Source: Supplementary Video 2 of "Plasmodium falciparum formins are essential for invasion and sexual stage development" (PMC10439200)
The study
The authors tag and conditionally disrupt two formins, FRM1 and FRM2 (actin-nucleating proteins), in blood-stage malaria parasites grown in human red blood cells (RBCs), and ask what each does in asexual and sexual stages.

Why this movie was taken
It is one of two example movies of FRM1-HA parasites (NF54 diCre background) treated from ring stage with rapamycin (100 nM in the methods; the movie legend says Rapalog) to excise the FH2-domain end of FRM1; Video 1 is the untreated comparison. Late schizonts that looked rounded, with condensed hemozoin pigment, were chosen for filming among RBCs. Single panel, low-intensity widefield brightfield, no fluorescent marker. A schizont contains merozoites, the invasive forms; the hemozoin-containing remnant is called the residual body. A spiky RBC shape is called echinocytosis. White and cyan arrows, if seen, were added by the authors. The printed clock runs from 0 to 4 min; the results text gives four frames per second (the methods say 4 s per frame). No scale bar is stated.

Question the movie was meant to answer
How do the schizont, its merozoites and the neighbouring RBCs behave over time when FRM1 has been disrupted?

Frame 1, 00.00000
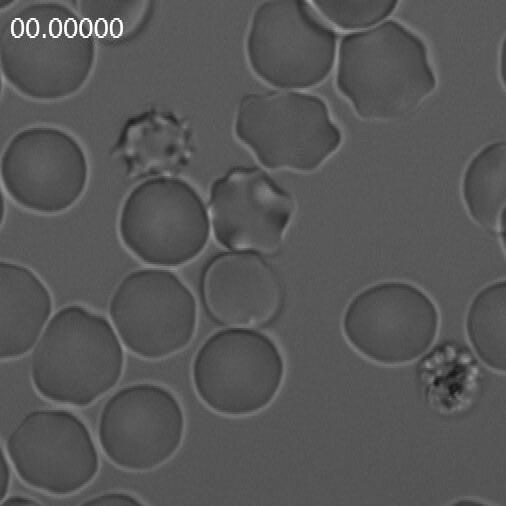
The system is the handover of a malaria infection from one red cell to the next. A late *P. falciparum* schizont is packed with merozoites around a residual body, where hemozoin, the crystallised waste of haemoglobin digestion, is concentrated. Normally the parasite breaks down its vacuole membrane and then the RBC membrane, the merozoites scatter, and each one attaches to a new RBC, deforms it, reorients its apex and enters through a tight junction, driven by an actin-myosin motor. The RBC often then turns echinocytic for a while. FRM1 is thought to nucleate the actin for that motor, so truncating it asks which steps fail: egress, separation of merozoites, attachment or entry.

At time zero, the schizont has finished dividing but its merozoites have not dispersed. They form a compact, grainy cluster around dark, condensed hemozoin, against or very near a smooth, oval RBC that makes a likely first target. I cannot tell whether the host membrane is still intact. I see no free merozoites among the cells. Several distant RBCs are already crenated, one densely spiky, and one is pale, probably having lost haemoglobin; since these shapes precede any visible release here, echinocytosis alone will not prove invasion. Without a marker, the frame cannot confirm FRM1 loss.

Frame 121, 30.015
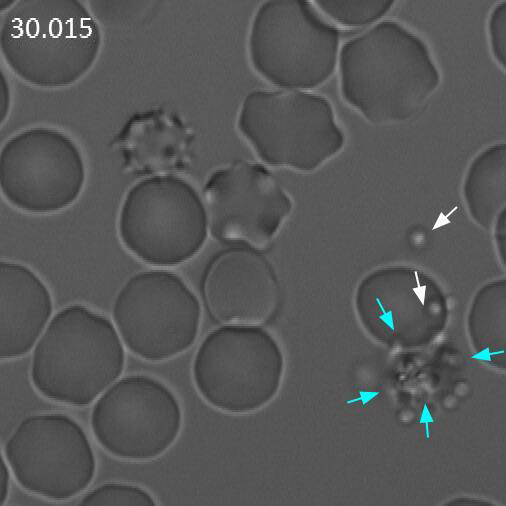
The schizont completes egress in a single burst: its merozoites stay packed until about 11.5 s and are scattering by 12 s. So abrupt a release suggests the host membrane was still confining them in the opening frame, then ruptured. This schizont can therefore egress after FRM1-disrupting treatment.

Separation is less complete. Two merozoites are pushed into the gap between the nearest RBCs, where at least one touches the rim of the farther cell, and one then reaches open medium by 30 s; the burst, drift or flow could carry it, so this does not demonstrate active motility. Many others spread only a short way and still ring the hemozoin-containing residual body about 18 s after release. Residual adhesion could hold them there, but a defect cannot be inferred without the untreated comparison.

Several merozoites overlap or touch the oval RBC and change position, suggesting brief contacts. Brightfield cannot separate those lying above the cell from those inside it. I see no sustained deep indentation or clear entry, and this RBC has not become spiky.

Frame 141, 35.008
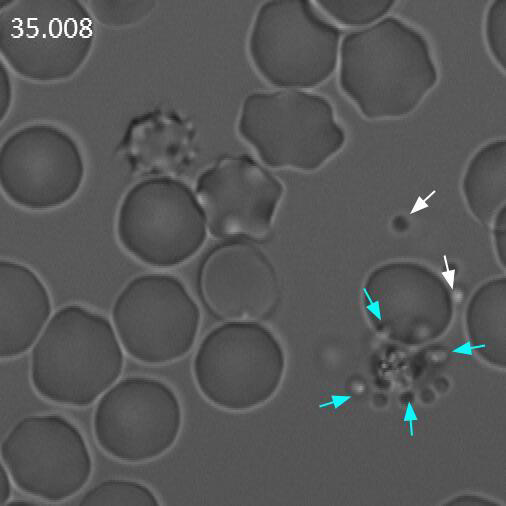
The released merozoites are touching the neighbouring RBC but not entering it. The merozoite that overlapped this cell's edge at 30 s lies outside its rim by about 32 s and is still in the gap beside it at 35 s. It was therefore on the surface, not inside. A second merozoite passes along the same rim, and another comes to overlap the edge facing the cluster. The RBC stays smooth, with no clear dent, so these contacts look weak or early; strong deformation normally comes before entry.

The merozoites around the residual body loosen slightly, with one moving outward by roughly its own width, but most stay within a cell diameter of the hemozoin. Residual adhesion or simply slow diffusion could explain this.

The free merozoite fades and then reappears dark, as if changing height in the medium, which fits drifting. Five seconds is too short to call failed entry, since invasion often takes tens of seconds.

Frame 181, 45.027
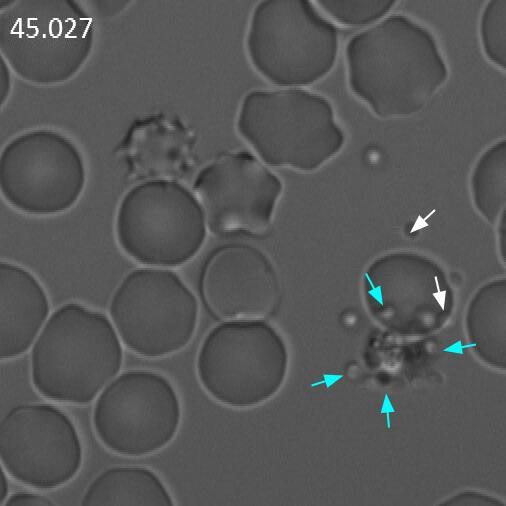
The released merozoites keep touching the neighbouring RBC without visibly entering it. One travels down the cell's side between 35 and 43 s, from its flank to the rim nearest the cluster, and still lies at that edge at 45 s. A weak, shifting attachment would allow this, but rolling or being carried by fluid would look similar, so it does not demonstrate motor-driven gliding. A companion drifts off into the gap toward the next RBC. Two others stay over the RBC's cluster-facing side, and their depth is unclear. The RBC shows no sustained deep dent or spikes.

Several merozoites still crowd the residual body about 30 s after release, and the ring has not widened. Because a few siblings move freely in the medium over the same period, residual adhesion now seems likelier than slow diffusion alone. The cluster and RBC also shift together slightly, perhaps through adhesion or local flow. Whether FRM1 loss causes this retention still needs the untreated comparison.

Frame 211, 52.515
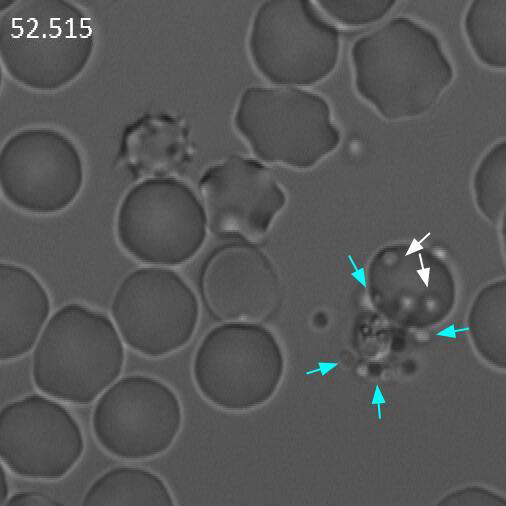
Free merozoites are now collecting on the neighbouring RBC, so attachment, at least loose attachment, still occurs after the FRM1-disrupting treatment. One merozoite arrives from the medium, meets the far rim at about 46 s, shifts along it and overlaps the cell by 52 s. A second stays at the rim near the cluster until about 50 s, then moves over the cell within two seconds. A third settles against the opposite flank.

The inward shifts could be entry, but movement across the upper or lower surface is likelier: another merozoite that overlapped the RBC at 45 s came back out to its edge by 47.5 s. The cell shows no deep dent, spikes or visible entry point. Motor-driven movement, rolling and drift all remain possible.

Around the residual body, individual merozoites become easier to distinguish, but several keep their places beside the hemozoin nearly 40 s after release. Their persistence strengthens the case for residual adhesion, while its cause remains unknown.

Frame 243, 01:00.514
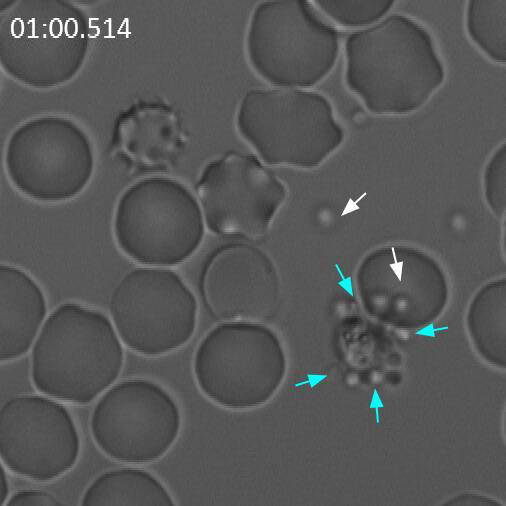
Two merozoites now lose their hold on the neighbouring RBC, so their attachment was reversible. The one overlapping the far side at 52 s returns to the rim by 54 s, is free at 55 s, and ends more than half a cell diameter away. It had therefore crossed the surface, not entered. The second separates briefly, touches again at 55 s, then leaves. Probably neither formed a tight junction, which normally commits a merozoite to entry, but why is unclear.

Two others stay over the RBC's cluster-facing side, shifting slightly. They may be more firmly bound, but their depth is unresolved. The RBC remains smooth, with no obvious entry dent.

A free merozoite closes on the residual body and by 58 s touches it beside the RBC, so not every merozoite there was continuously retained. Still, several siblings ring the hemozoin about 45 s after release, and cluster and RBC shift together, which again suggests adhesion. All this could be passive; nothing here requires motor-driven movement.

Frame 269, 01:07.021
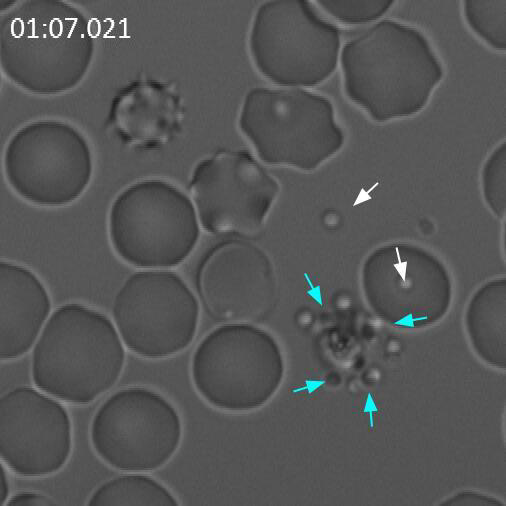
The merozoites continue to exchange weak contacts rather than visibly committing to entry. Of the two lying over the nearby RBC, one slips back to the rim by 01:03 and then sits beside the residual body, so it was not firmly held, as I had thought possible. The other moves toward the cell's centre, almost vanishes at 01:05, then reappears. This could be a change of height on the membrane, and neither entry nor a motor is needed to explain it. The RBC stays smooth and undented.

A second target is now being contacted: a free merozoite moves along the rim of a more distant, already angular RBC, then overlaps it by 01:07, so the capacity to reach and touch new cells persists.

The residual-body cluster opens slightly and draws back from the RBC, with one merozoite still at the shared edge. Several siblings nevertheless remain around the hemozoin over 50 s after release, probably through lingering adhesion. Whether FRM1 loss causes this remains untested here.

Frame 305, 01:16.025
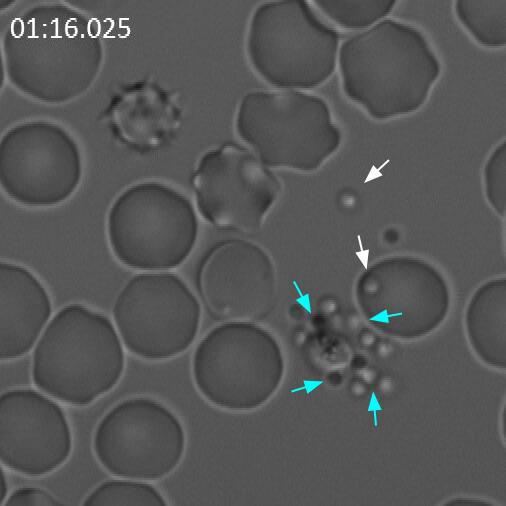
The merozoites still roam over red cells without committing to entry. The one near the centre of the neighbouring RBC at 01:07 shifts to its rim by 01:11, moves back inward and ends beside the flank at 01:16. A parasite held by a tight junction should stay at one entry point, so this one probably sits loosely on the membrane, rolling or being jostled. The RBC remains smooth and undented.

The merozoite on the more distant angular RBC also fails to settle: it crosses toward the middle by 01:08, returns to the edge and fades by 01:16, either detaching or changing height. Two siblings drift in the medium, one now close to the nearby RBC.

Around the residual body, outer merozoites spread slightly on the side away from the cluster's centre, yet several hold their places beside the hemozoin, including a dark one that barely moves. A minute after release, this selective persistence favours lingering tethers over slow diffusion, though without showing that FRM1 loss causes them.

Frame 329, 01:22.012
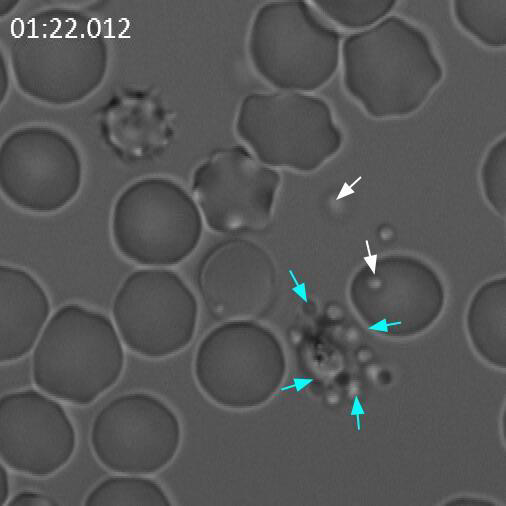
The merozoites remain loosely engaged, with no visible entry. The one over the neighbouring RBC's flank shifts inward by 01:18, back toward the rim at 01:19 and inward again by 01:20, then stays over the cell. This back-and-forth of about one body width fits a weak, flexible hold that lets the parasite be jostled better than a fixed tight junction. The RBC shows no deepening dent or spikes.

Two siblings stay in the medium. One drifts slowly and fades, while the other hovers off the RBC's rim, switching between dark and bright as it changes height or orientation; neither needs a motor. A faint body passes over the cell beside the angular RBC at 01:18 and lies just outside it by 01:22. It is probably the earlier visitor, which would favour detachment there.

Around the residual body, a dark merozoite becomes distinct at the outer margin and others shift, but most siblings still move with the hemozoin. The tethers are therefore probably loose rather than rigid, and they persist over a minute after egress.

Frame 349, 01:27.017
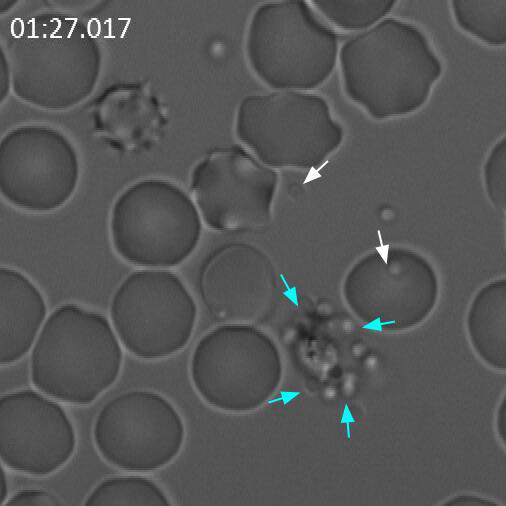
The released merozoites go on exploring without committing to entry. The one over the neighbouring RBC slips to the rim by 01:23, moves inward by 01:25, then ends nearer the rim again, fading and brightening on the way. This continued wandering fits a loose hold, and the RBC stays smooth and undented.

One sibling crosses the medium toward the angular RBC, covering roughly half a cell diameter in five seconds and repeatedly changing contrast as it tumbles or changes height. It ends close beside that cell, with no clear contact. The probable earlier visitor to the cell beyond is now sharply visible and farther off its rim, strengthening the case that it detached.

At the residual body, the dark outer merozoite shifts around the cluster's margin by about half a cell diameter within two seconds, then lingers there and fades. It may be untethered or on a very slack tether. Most siblings still move with the hemozoin over 70 s after release, so retention persists, its cause unresolved. Drift and jostling could explain all this movement.

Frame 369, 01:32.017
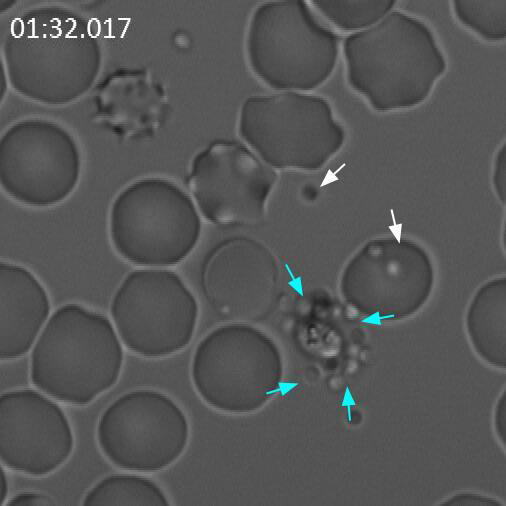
A second merozoite joins the neighbouring RBC, so capture from the medium still works nearly 80 s after release, but neither parasite visibly enters. The one already over this cell slips to the rim by 01:28, crosses to near the centre by 01:29, shifts toward the far flank and then returns by 01:32. That wandering again fits a loose surface hold rather than a fixed junction. Meanwhile, the sibling hovering off the rim reaches the edge by about 01:30 and lies just inside the outline by 01:32. The flank beside it flattens in that frame only, perhaps an early deformation, although tilting of the cell could give the same outline.

The merozoite near the angular RBC darkens and hovers just off its rim, so it has not attached yet. The probable earlier visitor also keeps drifting off.

At the residual body, one merozoite edges outward toward the pale RBC, and another lies clear of the cluster on its far side, the likeliest match to the slackly held one. Dispersal therefore continues slowly, while most siblings stay around the hemozoin and one touches the neighbouring RBC's rim.

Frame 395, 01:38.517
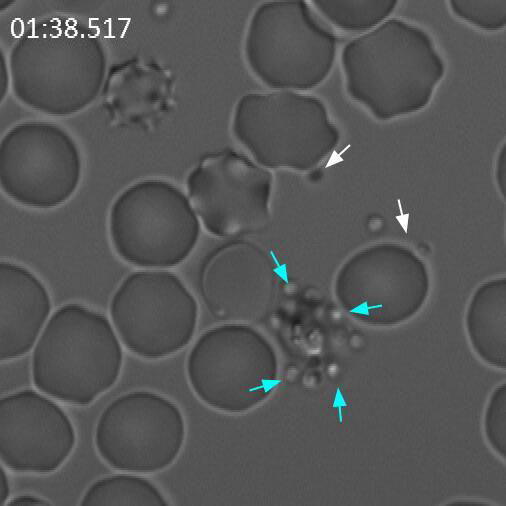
Both merozoites over the neighbouring RBC now come off it, so neither had entered or formed a lasting junction. The recent arrival is back at the rim by 01:33, lies outside it by 01:35 and is probably the one floating free at 01:38. The longer-term visitor drifts from near the centre to the far rim between 01:33 and 01:36, then sits just outside it. The RBC regains a smooth oval outline within half a second and forms no spikes, so the earlier flattening was at most a passing deformation, or tilt.

The merozoite hovering off the angular RBC now makes contact: it reaches the cell's edge by about 01:35 and is still there at 01:38, so it may have attached. Its hold cannot be judged yet.

Around the residual body, merozoites spread into a looser ring, and the one at the shared edge pulls back to, or just off, the RBC's rim. Most still stay close to the hemozoin about 85 s after release, which fits slack tethers.

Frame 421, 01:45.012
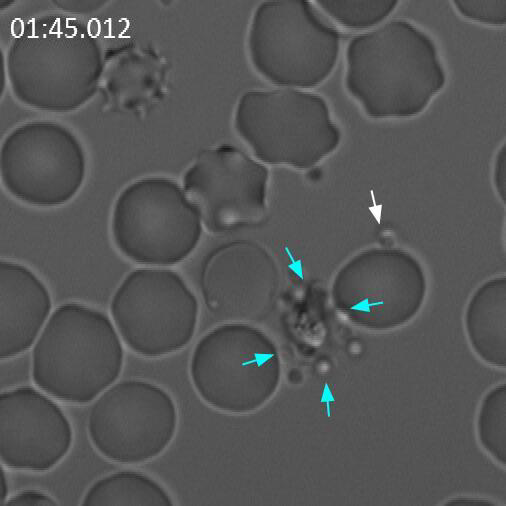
The merozoites show two grades of contact, a steady hold and a shifting one, but still no visible entry. The one beside the angular RBC keeps the same place on its rim through 01:45, about 10 s after arriving, so it has probably attached; the membrane there shows no new dent. By contrast, the visitor on the neighbouring RBC travels from its far shoulder along the rim, covering about a quarter of the cell's width between 01:42 and 01:43. It then lifts slightly off and meets the free sibling hovering there. Rolling or drift explains such an uneven slide more easily than motor-driven gliding, though neither is excluded.

At the residual body, the merozoite at the shared edge regains contact with the neighbouring RBC by about 01:42 and stays. A second fades against the rim of the RBC on the opposite side, and a third moves outward from the cluster, then drifts toward that same cell. Several siblings remain around the hemozoin about 90 s after release, so the loose retention persists even as individuals escape.

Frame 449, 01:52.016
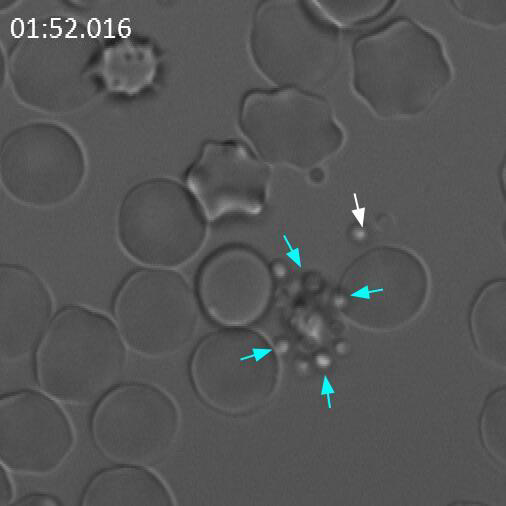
Retention and weak attachment now appear together: siblings still circle the hemozoin nearly 100 s after release, while a merozoite that had repeatedly touched the neighbouring RBC leaves it. That merozoite is back on the far rim at 01:46, slides to the shoulder by 01:48 and floats clear from 01:50, so again no junction held. Its companion drifts off and fades.

Around the residual body, at least five merozoites resolve separately. Two outlying ones below the cluster end about a body width closer to it, so the outward-moving sibling I described has probably rejoined the ring. Drift could do this, but slack tethers would also keep them from dispersing. The merozoite at the shared edge shifts about a body width along the neighbouring RBC's rim. Another stays beside the RBC opposite, and one comes close to the pale RBC, whose heavier outline reflects refocusing, not swelling.

The merozoite beside the angular RBC keeps its place but remains outside, about 17 s after arriving. No target shows a new dent or spikes.

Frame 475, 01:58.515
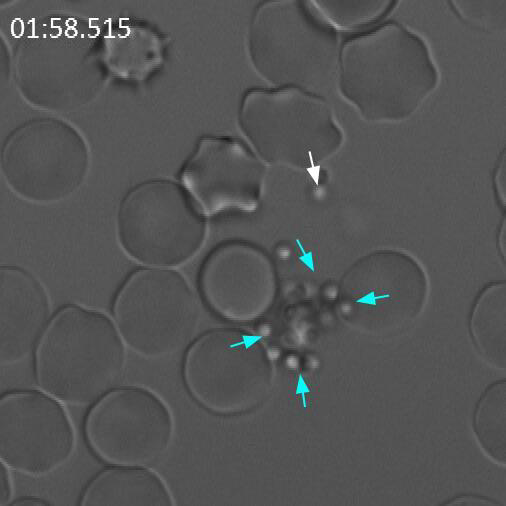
The merozoite ring now seems to turn around the residual body as a loosely connected group. Its lower members swing toward the RBC opposite while those above the hemozoin swing toward the neighbouring RBC, all in the same rotational direction. Independent diffusion would not easily produce this. Slack tethers carried by a turning cluster or local flow could, and most siblings remain close about 105 s after egress.

The turn brings new contacts. On the RBC opposite, one merozoite slides about a body width along the rim while a second reaches it by 01:58. A third joins the shared edge of the neighbouring RBC, where a sibling already overlaps the rim. Neither target visibly dents.

In the medium, one merozoite crosses more than half a cell diameter in six seconds and ends beside the sibling on the angular RBC, which has held its place for about 23 s without entering. A second eventually heads the same way and fades, so flow may carry both without gliding.

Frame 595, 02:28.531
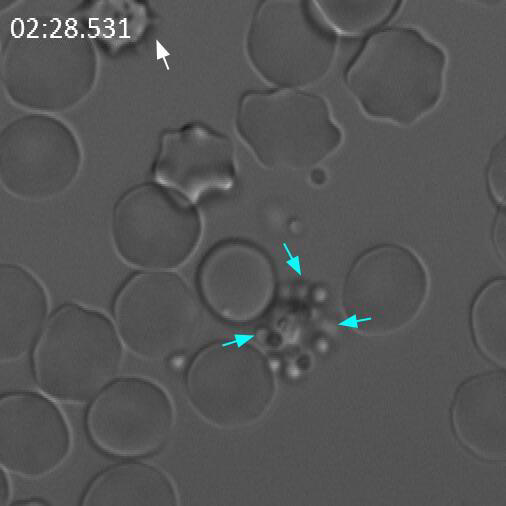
The merozoites divide further into a retained group and a few wanderers, and still none visibly enters. Around the residual body, roughly eight or nine stay within about a cell diameter of the hemozoin some 135 s after egress. The upper and lower-side members largely keep their places, so the turning I described was a brief shift, not sustained rotation. One keeps contact with the neighbouring RBC's rim, sometimes overlapping it, until about 02:17 but has withdrawn by 02:28, leaving that cell smooth and separated from the ring.

A wanderer appears over the RBC opposite at 02:08, crosses to its far flank, overlaps the next cell from about 02:14 to 02:18, then returns to the gap: two cells touched or passed over, neither entered.

The authors' white arrow tracks another across the angular RBC toward the densely spiky one. The body is faint, seen best at 02:13, and a nearby crenated RBC shifts the same way, so flow could carry it, although gliding remains possible. The sibling at the angular RBC's edge remains outside after more than 50 s, suggesting attachment without penetration.

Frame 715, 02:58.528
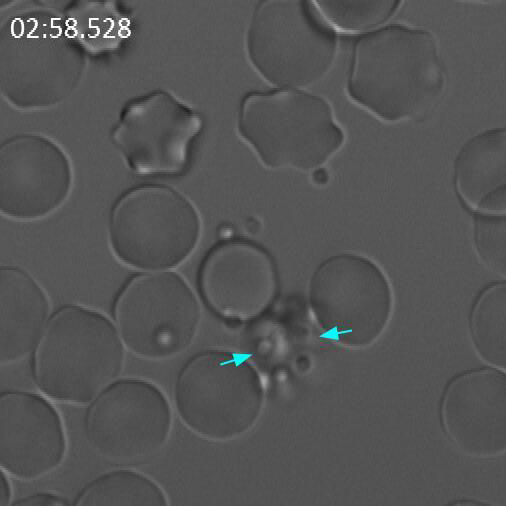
The released merozoites remain in the contact stage: they meet new surfaces, yet none visibly enters. One leaves the residual-body group along the pale RBC's lower rim, covering about half a cell diameter in roughly 10 s. That steadier course could be gliding, but the hemozoin cluster and the neighbouring RBC also shift the same way, so flow or rolling may explain it. A free sibling reaches the pale cell's opposite rim by 02:58. The wanderer in the gap ends over another RBC, depth unresolved; its earlier back-and-forth favours surface contact.

The neighbouring RBC drifts back against the group, bringing merozoites to its near edge. This contact comes from RBC movement rather than parasite dispersal. The RBC's side flattens slightly against the group from about 02:56, but no narrow entry dent forms. Several siblings still surround the hemozoin about 165 s after egress; softer focus prevents a reliable count, so fewer distinct bodies need not mean release.

The sibling on the angular RBC keeps its place for over 80 s, supporting durable attachment without penetration. No new echinocytosis appears.

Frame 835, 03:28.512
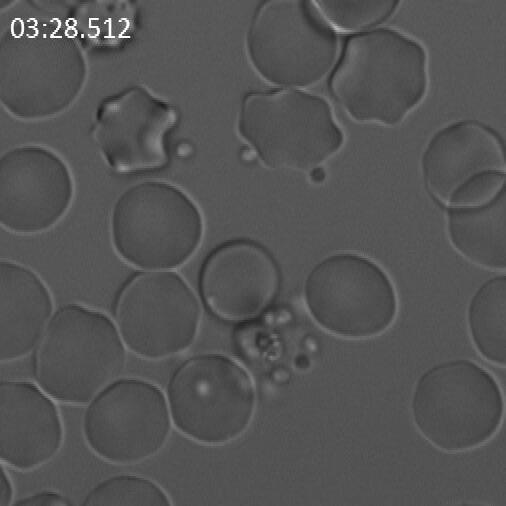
The merozoites keep leaving one red cell for another, so contact continues more than three minutes after egress without visible entry. The wanderer whose depth was unresolved slips to its RBC's rim by 03:08, and that cell is clear by 03:28, so it was most likely on the surface. The merozoite at the pale RBC's lower rim also leaves. One of these, or a sibling, passes over the RBC opposite from 03:18 and still overlaps it, depth unclear. A body that lies over the neighbouring RBC from 03:13 moves to the near rim by 03:25 and is just outside it, blurred, by 03:28, so it too had only crossed the surface. That cell's flattened side rounds up again by 03:18.

Two free siblings leave the pale RBC's vicinity and travel nearly a cell diameter together. They then part, one to the angular RBC's rim, the other beside the coarsely crenated cell. Their shared path suggests flow rather than gliding.

The long-attached merozoite stays outside the angular RBC after about 110 s. Sharper focus shows several siblings still around the hemozoin about 195 s after release, so loose retention persists.

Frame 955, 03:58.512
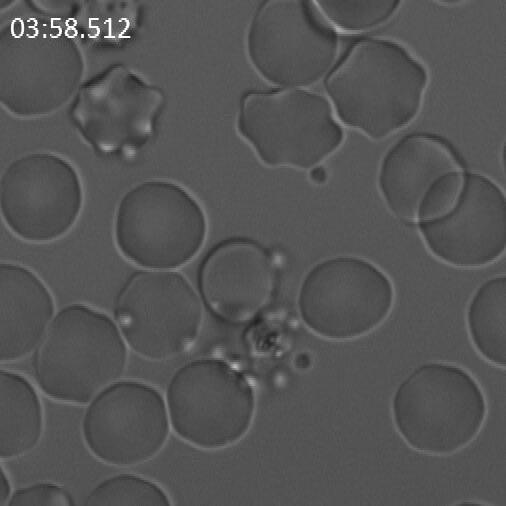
By the end of the movie the merozoites have egressed and are still finding red cells, but nearly four minutes after the start none has visibly entered one. The body overlapping the RBC opposite gains companions by 03:38, then merozoites line that cell's rim, so these were probably surface contacts. One overlaps the neighbouring RBC again at 03:32, leaves by about 03:43 and probably reaches the pale RBC. Neither the neighbouring nor the pale RBC gains a lasting dent or spikes.

Another crosses the RBC beside the pale cell from rim to rim in about 8 s. Its course is irregular: it lingers near the centre and reverses by about a body width, so its path is roughly twice the distance gained. Rolling or thermal jostling explains this better than steady gliding. Near the crenated RBC, a merozoite drifts off, touches a round cell, and it or its companion reaches the crenated edge by about 03:46. It shifts around there and settles beside a lower spike only from about 03:53.

The merozoite on the angular RBC remains outside after about 140 s. In other work, deformation takes about 10 s and entry about another 10 s (PMC4344246), so it has probably stalled after attachment. Several siblings still surround the hemozoin about 225 s after release. The pattern fits a block before entry plus incomplete separation, but attributing either to FRM1 loss needs the untreated comparison.

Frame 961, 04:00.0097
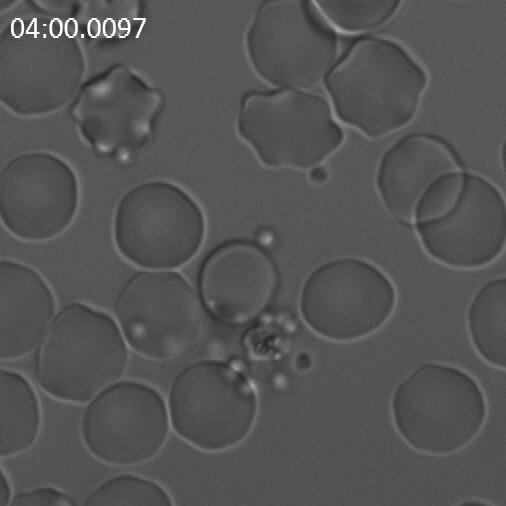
The movie closes with the merozoites still sampling red cell surfaces without visible entry. Two now lie over the RBC beside the pale cell. One moves inward from the rim by about a body width. The other darts inward within half a second, swings back toward the lower edge and blurs as it changes height. Such reversals fit loose rolling or thermal jostling better than motor-driven travel, in keeping with the irregular crossing of this same cell just before.

Another slips around the pale RBC from flank to shoulder, about a third of that cell's diameter in 1.5 s, and ends at or just off the rim; drift could explain this too. By contrast, the sibling on the angular RBC keeps its place after about 145 s, so durable attachment coexists with weak contact. The one beside the crenated cell's spike also stays put, but only for the last few seconds. Several merozoites still surround the hemozoin. No target dents or newly turns spiky. Egress and attachment therefore occur here, while entry is not seen; whether FRM1 loss explains this still depends on the untreated comparison.

